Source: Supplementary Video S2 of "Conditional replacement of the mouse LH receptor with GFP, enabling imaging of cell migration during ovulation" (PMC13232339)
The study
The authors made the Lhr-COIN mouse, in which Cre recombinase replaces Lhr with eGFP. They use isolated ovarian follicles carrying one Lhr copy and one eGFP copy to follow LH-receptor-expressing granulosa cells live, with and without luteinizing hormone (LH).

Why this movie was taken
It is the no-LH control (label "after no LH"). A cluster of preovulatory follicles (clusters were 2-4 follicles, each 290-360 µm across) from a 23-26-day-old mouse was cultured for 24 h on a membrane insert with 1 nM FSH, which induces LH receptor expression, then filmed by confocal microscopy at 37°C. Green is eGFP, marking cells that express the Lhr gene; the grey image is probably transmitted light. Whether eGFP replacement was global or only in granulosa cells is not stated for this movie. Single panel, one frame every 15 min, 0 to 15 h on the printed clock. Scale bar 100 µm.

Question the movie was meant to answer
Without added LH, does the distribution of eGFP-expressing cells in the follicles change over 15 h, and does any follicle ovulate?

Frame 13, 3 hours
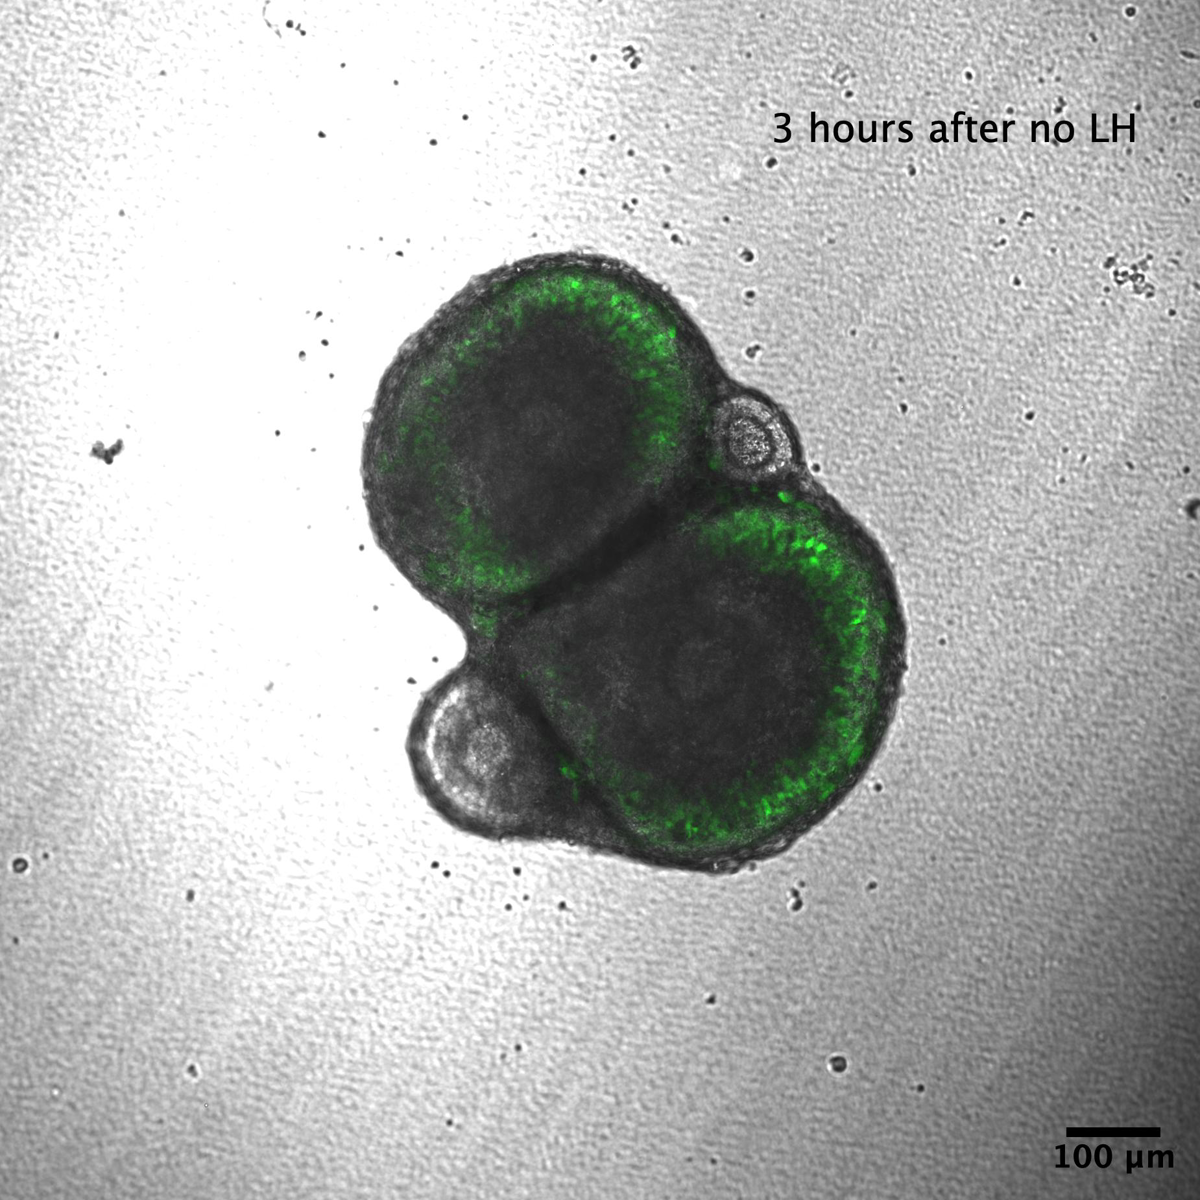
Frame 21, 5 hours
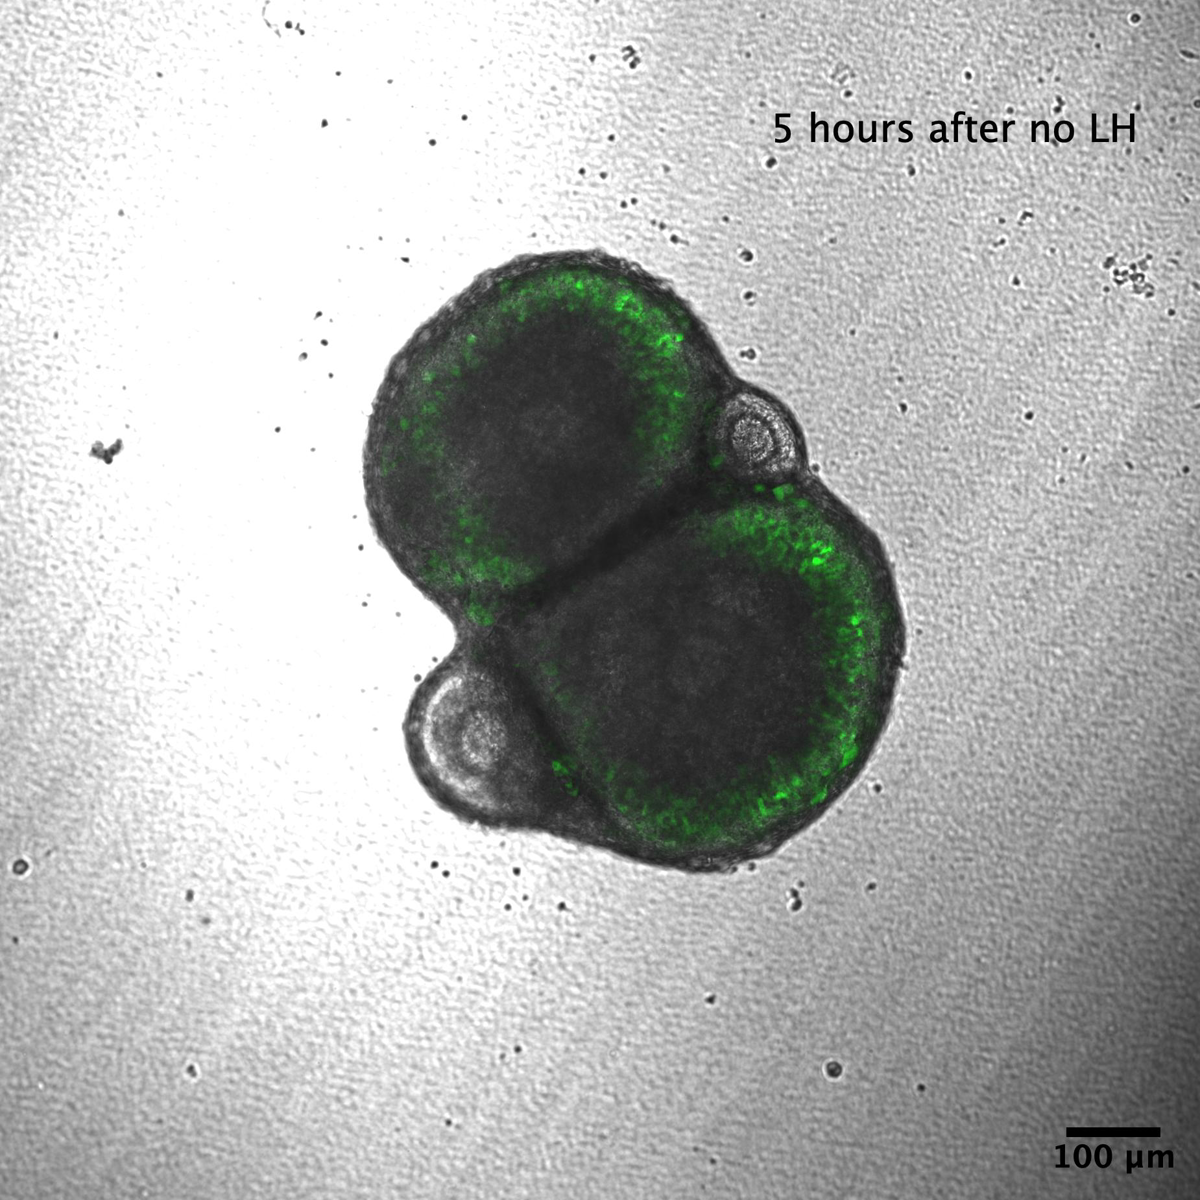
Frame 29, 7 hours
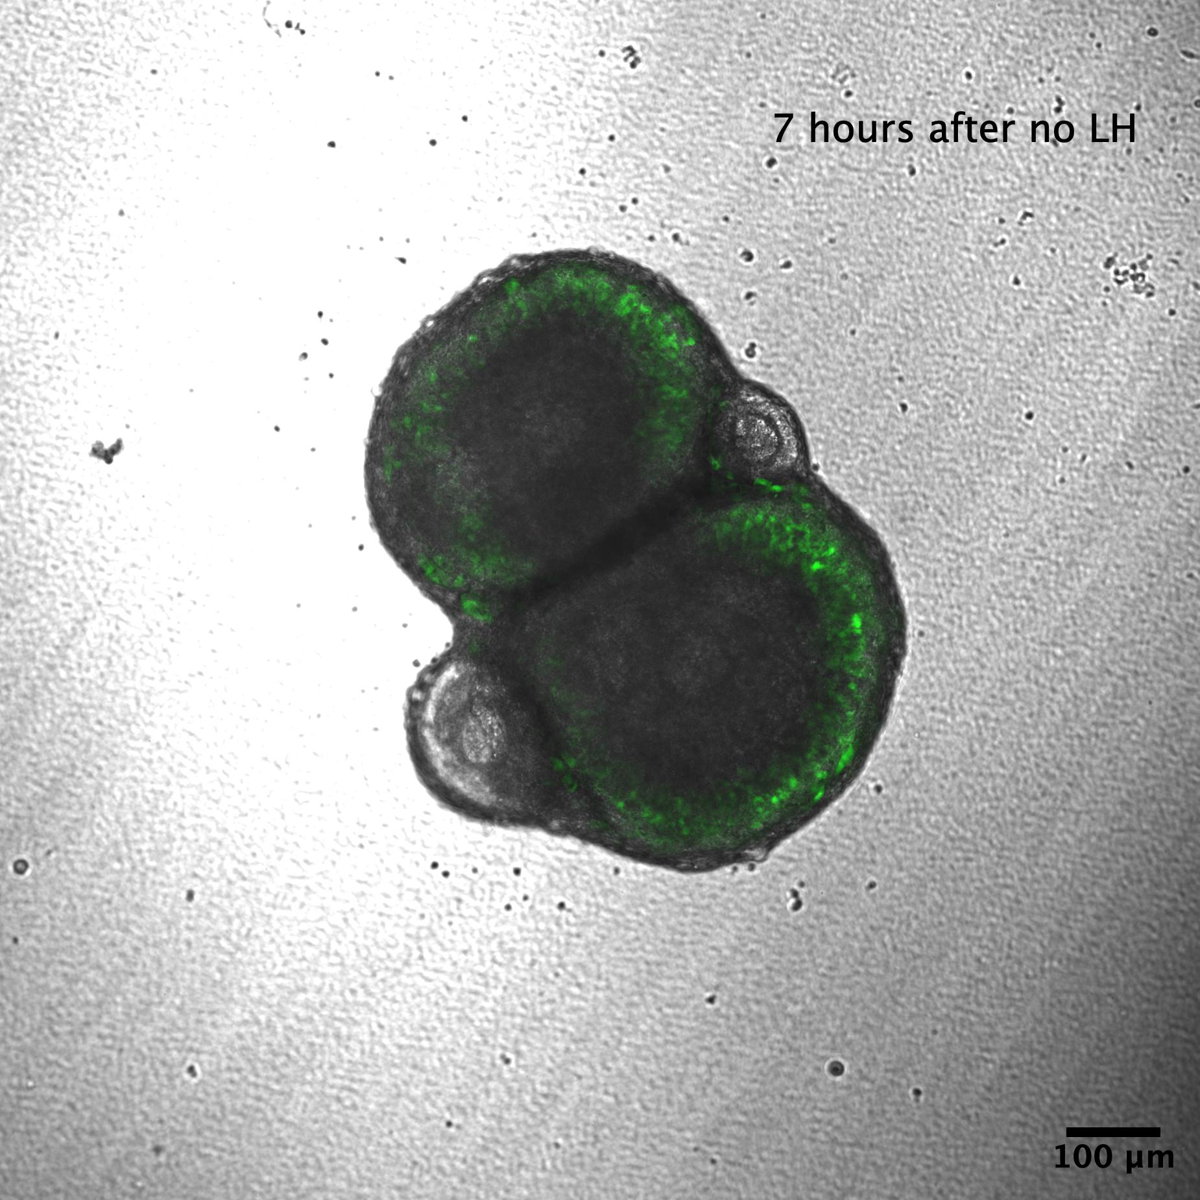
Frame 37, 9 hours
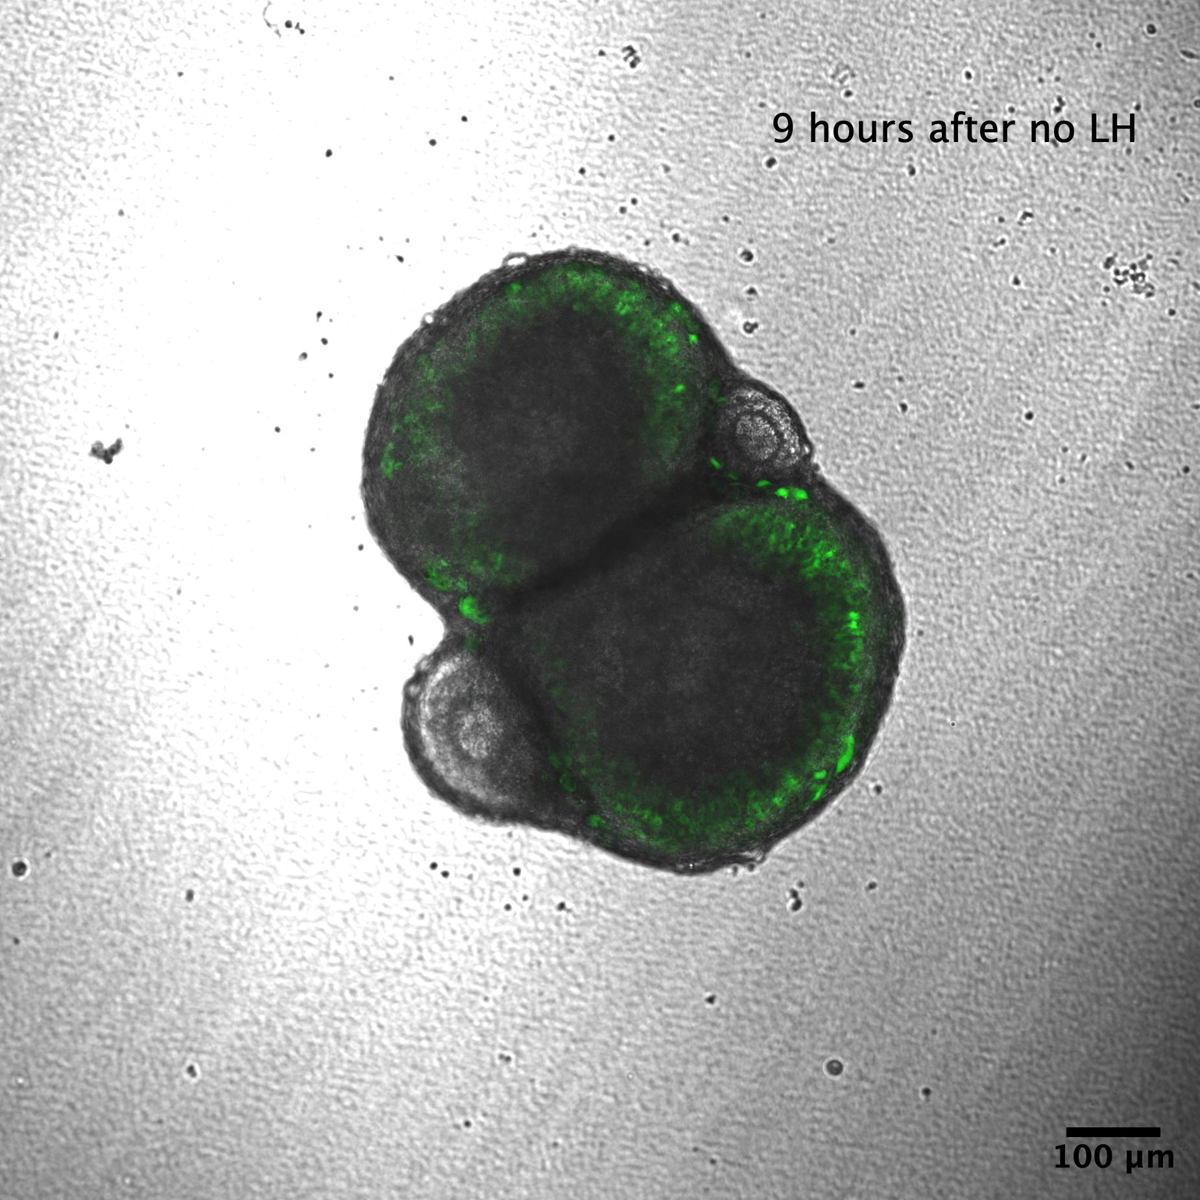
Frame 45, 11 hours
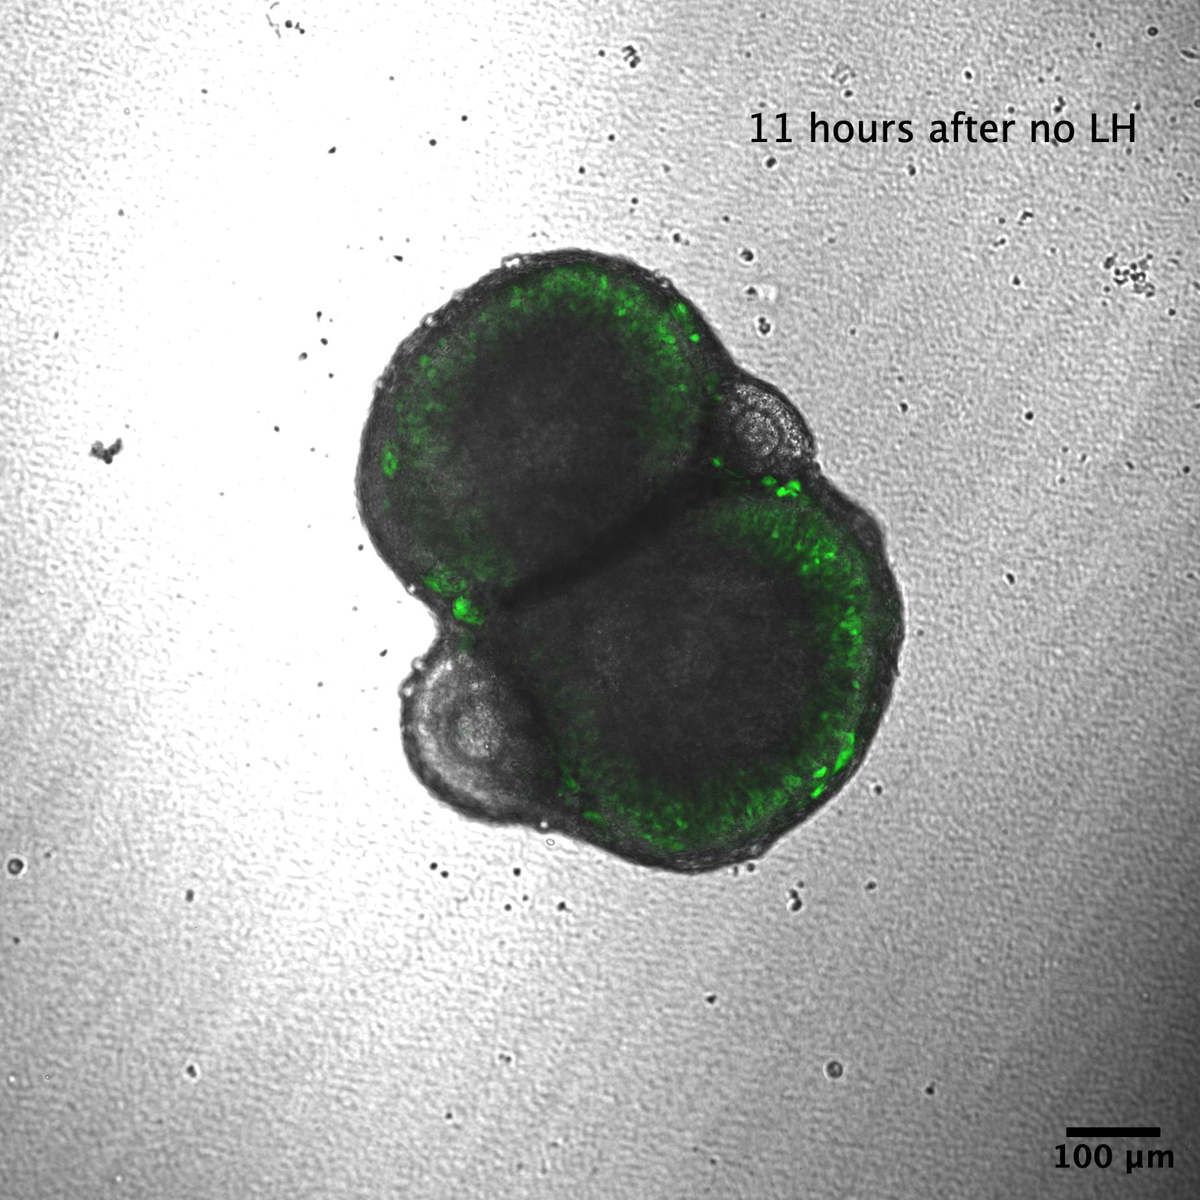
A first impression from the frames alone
Extramural eGFP-positive cells brighten at two follicle junctions without LH, while the granulosa bands do not. Frames: both junctions start with faint or small eGFP signals. By about 9-13 h they hold some of the brightest bodies in the cluster, while the mural bands dim and then only partly recover. Opposite trends in one image make uniform bleaching or laser drift an incomplete explanation. Known: theca and interstitial cells can express Lhr. Inference: these cells may raise Lhr-eGFP in culture independently of LH, or condense into the section as the tissue compacts. If they are theca, eGFP replacement in this animal was not restricted to granulosa cells. Tissue settling remains a strong alternative.

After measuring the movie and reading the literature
Bright cells appear between follicles without added LH
In one cluster of mouse ovarian follicles kept 15 hours without luteinizing hormone, green cells at two follicle junctions, probably theca or interstitial cells, become much brighter in the imaged slice while the granulosa layer fades, but a single slice cannot tell whether they make more reporter or move into view.

The decisive tests cannot be run on this movie: it has no depth information, no cell-type marker, no stated genotype and no second no-LH cluster. What follows is one cluster.

The Lhr-COIN reporter marks cells in which the LH-receptor gene is active. Granulosa cells switch it on under FSH; theca and interstitial cells express the receptor anyway. The no-LH movie was made to show that the granulosa distribution is stable. The question here is what happens outside the granulosa.

The observation holds at 2 of 2 junctions. At the right one the mean rises from about 1 to 30, starting near frames 8-13; at the left, a dim body present from the start becomes bright and compact, mean 10 to 36. Both mural bands dim and only the lower recovers slightly. Opposite trends in one frame, zero background and stable debris exclude laser or stage-focus drift as the cause. Of three rim sites, the upper-left one also brightens; the two lower-right ones sharpen without a net rise in mean.

Identity is inferred. Position and spindle shape fit theca or interstitial cells, and Figure 3A shows theca eGFP before FSH in globally inverted follicles. Both global and granulosa-only inversion were used for imaging; if the cells are theca, this animal carried the global one. Two clefts in the LH movie stay dark, which may reflect LH, genotype or a different cluster. Escaped granulosa cells and autofluorescent cells are not excluded.

Cause is untested. Movement is favoured: small follicles shift 21-23 pixels, the right cleft darkens in transmitted light, bodies move laterally, right-cleft signal jumps by nearly half in 30 minutes, and one spindle body brightens then loses over half its peak in 45 minutes, too fast for eGFP turnover. Against movement alone, the upper-left rim body brightens about fourfold in place, and the left-cleft body brightens without growing, though a slow depth shift could do this. I put reorganisation at about 60% and a true reporter rise at about 25%.

The paper does not report this in the passages and figures seen; its quantification covers only the mural layer, to 8 h. Its conclusion on granulosa cells is untouched. What is new is an extramural time course in one cluster, of a cell type the paper already shows to be eGFP-positive.

Test: z-stacks over 15 h without LH, global versus AroCre inversion, integrated eGFP per cell, then CYP17A1/FOXL2 staining. Steady integrated signal would end the novel reading.

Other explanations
1. LH-independent rise of eGFP per cell in theca/interstitial cells during FSH culture (about 25% as main cause). For: upper-left rim site and left cleft, as above, while the bands dim. Against: right-cleft steps, rise and fall of the spindle body, 2 of 3 rim sites with no net rise in mean, dark clefts in the LH movie; volume test not possible.
2. Granulosa cells leaving the follicle (about 13% for identity). For: tail toward the band edge in frames 12-15. Against: crossing the basal lamina not seen; left-cleft body present from frame 1.
3. Autofluorescent, phagocytic or dying cells (about 15% for identity). For: bright rounded late bodies. Against: spindle shapes; the paper calls autofluorescence minor. Spectra cannot be tested in a one-colour overlay.
4. Laser, display or stage-focus drift (under 5%). Against: opposite trends in one frame, stable debris, background 0. For: several sites and the band share frame-to-frame fluctuation (r about 0.5-0.7) and tissue sharpness falls slightly, so a common component exists; it cannot produce opposite trends.
5. Clearer light path through the cleft. Against: transmitted light falls there, although this is not the emission path.

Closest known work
PMC13232339 (opened), nearest: same movie; eGFP in theca shown at one time point before FSH (Figure 3A). New here: only a 15 h time course of extramural bodies in one no-LH cluster. PMC13271095 (opened, selected passages): published version, same wording. PMC13627737 (opened, selected passages): same group, clusters with Lhr-KO eGFP follicles, eGFP used to identify follicles; no extramural time course in the passages read. PMC11434234 (opened, selected passages): mural granulosa cells escape from cultured follicles punctured before hCG; bears on rival 2, but needs puncture. PMC2129115 (not opened, abstract only): LH induces CEBPD in theca and interstitial cells; different gene, LH-dependent. Searches for live theca imaging and for LH-independent Lhcgr rise in cultured theca gave no match in titles and openings.

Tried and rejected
Stage drift or defocus (debris stable). Global gain change (opposite trends). My earlier claim that the lower-right rim bodies brighten two- to fourfold: withdrawn, since it was measured from a trough in peak values and the site means do not exceed frame 1. Doubling of mean above threshold in the right cleft as per-cell expression: rejected, as thresholds and partial volume can give it. Repetition in the LH movie: clefts dark but confounded.

